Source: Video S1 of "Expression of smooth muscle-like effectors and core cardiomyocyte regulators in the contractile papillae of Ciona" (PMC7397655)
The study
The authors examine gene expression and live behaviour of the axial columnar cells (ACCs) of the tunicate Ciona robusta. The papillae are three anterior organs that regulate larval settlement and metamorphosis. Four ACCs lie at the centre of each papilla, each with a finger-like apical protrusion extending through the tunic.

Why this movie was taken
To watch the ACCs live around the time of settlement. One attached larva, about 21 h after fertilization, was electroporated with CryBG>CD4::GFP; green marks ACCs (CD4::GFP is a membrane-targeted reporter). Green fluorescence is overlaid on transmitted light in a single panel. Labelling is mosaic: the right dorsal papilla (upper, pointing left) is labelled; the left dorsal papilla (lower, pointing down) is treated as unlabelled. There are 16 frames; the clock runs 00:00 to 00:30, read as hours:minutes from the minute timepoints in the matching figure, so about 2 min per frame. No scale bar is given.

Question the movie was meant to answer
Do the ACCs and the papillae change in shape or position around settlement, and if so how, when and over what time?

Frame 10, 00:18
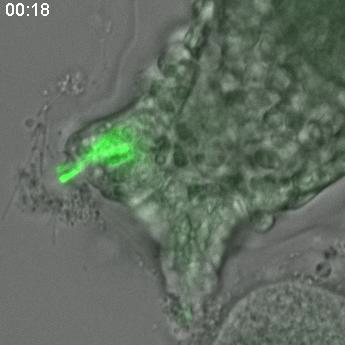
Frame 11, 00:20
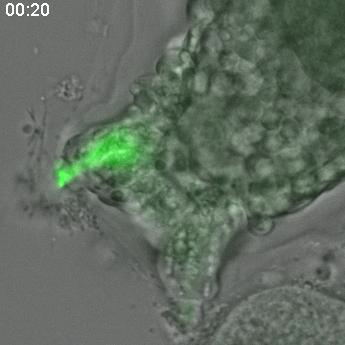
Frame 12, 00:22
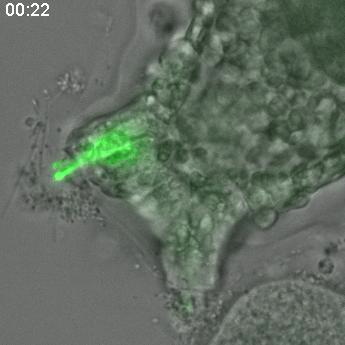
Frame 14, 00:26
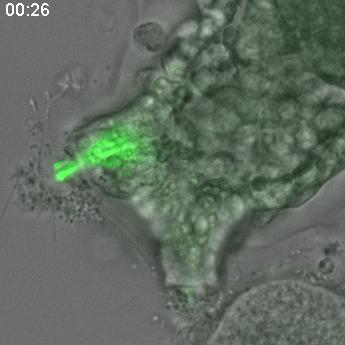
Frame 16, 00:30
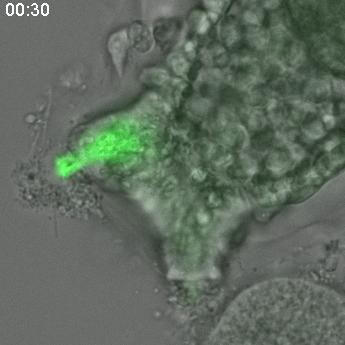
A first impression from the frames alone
The retracting papilla forms a flat, flared collar while a narrow GFP-bearing plug stays outside it. Seen: the end of the left papilla tapers smoothly at the start. From about 00:20 a straight edge crosses it, and by 00:26 to 00:30 this is a thick flat rim whose corners flare wider than the shaft just behind it. The faint apical signal stays distal to the rim in a narrow plug among the particles. Inference: the organ is not simply shortening. The outer epidermal sleeve may slide back and fold around central processes still held in tunic or adhesive, or the epidermis may pull away from a stiff tunic/cuticle sleeve. A sleeve-and-core retraction would imply that different papilla cell types move by different amounts. The plug also moves inward somewhat, so it is not rigidly fixed, and refocusing may sharpen the rim.

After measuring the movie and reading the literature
Shrinking sticky papilla ends in a flat rim
In one attachment organ of one settling sea-squirt larva, the blunt end becomes a bright flat rim as the organ pulls back, and the thin central stalk, already sticking out from the start, moves in at least as far as the rim instead of being left behind.

What could not be tested: one larva was filmed, in one plane, without epidermal, tunic or adhesive markers. The rim is seen in 1 of 2 papillae, and the only companion movie is a 16 s fluorescence recording. Cell identity, cause and mechanism are therefore open.

The shape change itself is real. The end of the left papilla carries a flat bright rim in all five frames from 12 (00:22) to 16. Rim contrast nearly doubles while sharpness of the neighbouring egg and adherent particles falls slightly, so general refocusing does not explain it. The onset is weaker: frame 11 has a displacement and focus change, and its line crosses only the stalk base.

The starting shape was misread. From frame 1 a shoulder about 50 px wide steps down to a stalk about 25 px wide, so the plug was always exposed. The flare is measurable in two of five rim frames, reaching about 7 px, and the rim is no wider than the old shoulder.

The deciding question is whether the core is left behind. From frame 12 to 16 the rim recedes 9.5 px by height (7-9 by template), debris 9-12, the transmitted-light stalk 11, the GFP distal edge 12, and the GFP centroid and template about 15, against 3.5 for the neighbouring egg. A sleeve sliding over a held core predicts a stationary plug and a widening gap. Neither appears: the centroid gap falls from about 20-22 px in frames 2-10 to 11 px. How far the core outruns the rim is uncertain. The distal edge and stalk give only 1.5-2.5 px, the centroid may be biased by shaft glow, early and late landmarks differ, and tilt may contribute. I keep the narrower claim that the core moves at least as far as the rim.

The paper already illustrates this. Fig. 4c prints the same frames, captioned as the ACC protrusion retracting into the papilla. The text proposes that contraction draws the fingers inwards against resistance from adhesive and surrounding cells. In passages and figures examined the rim is not named or measured. Papilla anatomy offers a plausible outer ring, peripheral collocytes around a central core, and a tunic edge or fold remains possible. An earlier detailed account of papilla retraction, cited in PMC7578030, was not opened.

Verdict: a correctly seen late shape, a corrected starting geometry, and an inference of differential movement whose held-core form is contradicted. What is left is an unnamed rim in one papilla, of low interest until repeated with membrane and tunic labels.

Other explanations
1. Outer sleeve slides back over a core held fixed in tunic or adhesive (first reader's lead idea). For: a core projects beyond the rim; the late waist could reflect tension. Against: it predicts a widening gap and a stationary plug, but core and debris move inward as far as the rim or further, and the gap does not widen in any measure. A brief hold around frames 10-12 is not excluded because of the jump in frame 11. About 0.08.

2. Epidermis withdraws from a stiff tunic, and the rim is the tunic opening or a fold at it. For: straight, bright, sharp-cornered edge; ACC fingers pass through a tunic opening. Against: the rim moves 9.5 px with the tissue, and no rigid sleeve remains visible distally. No tunic stain, so untested. About 0.17.

3. Pre-existing edge brought into focus or rotated into view. For: faint line at this level in frames 5 and 7; jump and focus change at frame 11. Against: rim contrast rises for 8 min while reference texture does not. It may explain the abrupt onset; tilt without focus change is not excluded. About 0.1 as the whole account.

4. Whole-body drift. For: egg moves -3.5 px and left tunic debris about -4 px from frame 12 to 16, so up to about a third of the motion may be shared. Against: rim and core move 9.5-15 px. About 0.05.

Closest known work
Nearest: PMC7397655 (source; opened, passages and figures). Same event in Fig. 4c, same core-versus-surround resistance idea. Left over: the rim is not named or measured there in what I read.
PMC10962819 (opened, passages): ACCs and inner collocytes in a central Islet+ core, outer collocytes at the periphery; supplies candidate core and ring, no live retraction geometry found.
PMC7578030 (opened, passages): papillae retract in the adhesion stage; cites earlier detailed work on papilla retraction in C. robusta, which I did not open and which could already describe the rim.
PMC12176390 (opened, passages): papilla retraction as a signature of metamorphosis.
PMC4275875 (opened, passages): review; Ciona ACC protrusions cross both tunic layers.
PMC13640620 (opened, passages): papilla cell elongation, not retraction.
Cloney's Distaplia papers (eversion, then axial-cell contraction): known only through the source and the review, not opened.

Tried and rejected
Strongest horizontal edge as an automatic rim finder failed before frame 12 because cell texture dominates; early heights use the shoulder read from enlarged frames, and the automated right-shoulder estimate scatters by a few px. Axial GFP peaks were noisy and merged with shaft signal. The claim that the core clearly outruns the rim was narrowed after a check: the centroid and template give about 5-6 px extra, the distal edge about 2.5 px, the stalk template about 1.5 px. Direct 12-to-16 matching of the stalk in transmitted light was discarded (score 0.47, spread -9 to -23 px). Frame 11 was not used for onset or gap. Row-wise outlines jump to internal edges in some rows, so only stable rows were read. Six literature searches found no separate report of a collar.

